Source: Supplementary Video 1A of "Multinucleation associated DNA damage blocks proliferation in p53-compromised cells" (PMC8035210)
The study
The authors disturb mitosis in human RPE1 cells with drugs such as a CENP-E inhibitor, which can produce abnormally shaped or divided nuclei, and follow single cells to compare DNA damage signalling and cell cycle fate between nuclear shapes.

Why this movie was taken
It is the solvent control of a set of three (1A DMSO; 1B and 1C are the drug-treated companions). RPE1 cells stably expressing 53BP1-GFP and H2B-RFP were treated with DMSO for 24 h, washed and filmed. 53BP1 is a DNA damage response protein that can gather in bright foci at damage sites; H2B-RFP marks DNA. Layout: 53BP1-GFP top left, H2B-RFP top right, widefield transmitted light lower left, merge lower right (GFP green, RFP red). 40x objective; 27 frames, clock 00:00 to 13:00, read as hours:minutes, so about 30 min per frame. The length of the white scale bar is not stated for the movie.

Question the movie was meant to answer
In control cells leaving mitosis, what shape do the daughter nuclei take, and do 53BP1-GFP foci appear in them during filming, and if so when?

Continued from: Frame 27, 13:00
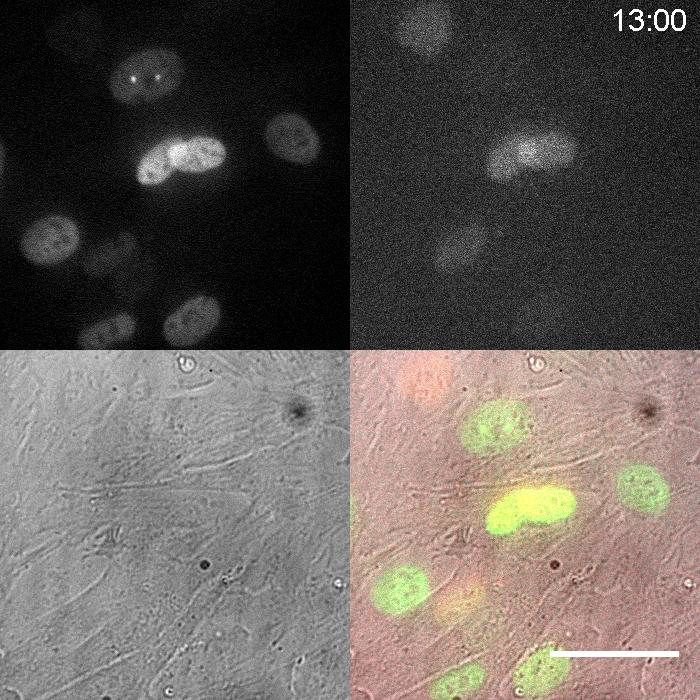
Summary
This control cell divided into two migrating daughters, each with one undivided nucleus. At 00:00 it was in late telophase, with H2B-RFP in two compact masses and 53BP1-GFP still cell-wide. By 00:30, 53BP1 had concentrated in two small nuclei, as expected once the envelope reseals and import resumes. The nuclei enlarged and dimmed fastest until about 02:00, probably as chromatin decondensed and the cells flattened, then grew by roughly another fifth by 04:00 and little after that.

From then on, crawling dominated. The daughters met at 05:00, were far apart by 07:00–08:30, approached again and overlapped in projection by 13:00. Their nuclei rotated and acquired dents that eased within hours, probably under cytoskeletal or neighbour pressure. 53BP1 stayed mostly diffuse around dark, probably nucleolar, patches, apart from a small focus at 04:30–05:00 in the originally lower daughter. Meanwhile, one interphase neighbour kept two foci from about 02:00 to the end, and a dim neighbour gained bright 53BP1 points at 05:30–06:30.

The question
The movie answers the question clearly for this one division, but only partly for control cells generally. Each daughter formed a single, mostly oval nucleus, with reversible notches or waists (04:00, 09:00, 10:00). The two-lobed outline at 13:00 is two overlapping nuclei.

Neither daughter gained a lasting focus, in line with the authors' description of this control. One showed a small focus at 04:30–05:00, no longer evident by 05:30; a point at 02:30 does not rise above the graininess. The other showed none. Sister identities after the 05:30 passing are well supported, because one nucleus keeps the same large dark patch. Half-hourly frames could miss brief or out-of-focus foci. In drug-treated companion 1C, by contrast, lobed nuclei carry several bright foci over many hours. Single movies cannot give frequencies, and neighbours here show that undrugged cells also carry foci.

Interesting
First, the neighbour's two foci kept nearly constant spacing for about eleven hours while its nucleus moved and turned. They could be 53BP1 nuclear bodies, which in other work mark lesions inherited from incomplete replication and are seen in G1 (PMC5751214), or slow-repair sites. I am confident they persist, not what they are. Staining for γH2AX, with a cell-cycle reporter, would help.

Second, bending had different sequels. The daughters' nuclei dented during contact (09:00–09:30) without distinct new foci, whereas the dim neighbour, indented at 03:30–04:30, showed new 53BP1 points about an hour later, and probably still held a focus at 08:00–09:00. One case cannot show cause, and a fold or focus change could contribute. Confining cells in channels of known width while imaging 53BP1 and an envelope-rupture reporter would test it.

Third, the sister's nucleus swung through about 135° between 07:00 and 09:30, turned back about 40° by 10:00, then resumed its first direction through about 90° by 11:30, its dark patches moving with it. I am fairly sure it rotated and reversed, less sure whether the cell turned too. Imaging the centrosome and cell outline, with dynein or nucleus–cytoskeleton links inhibited, would separate these.

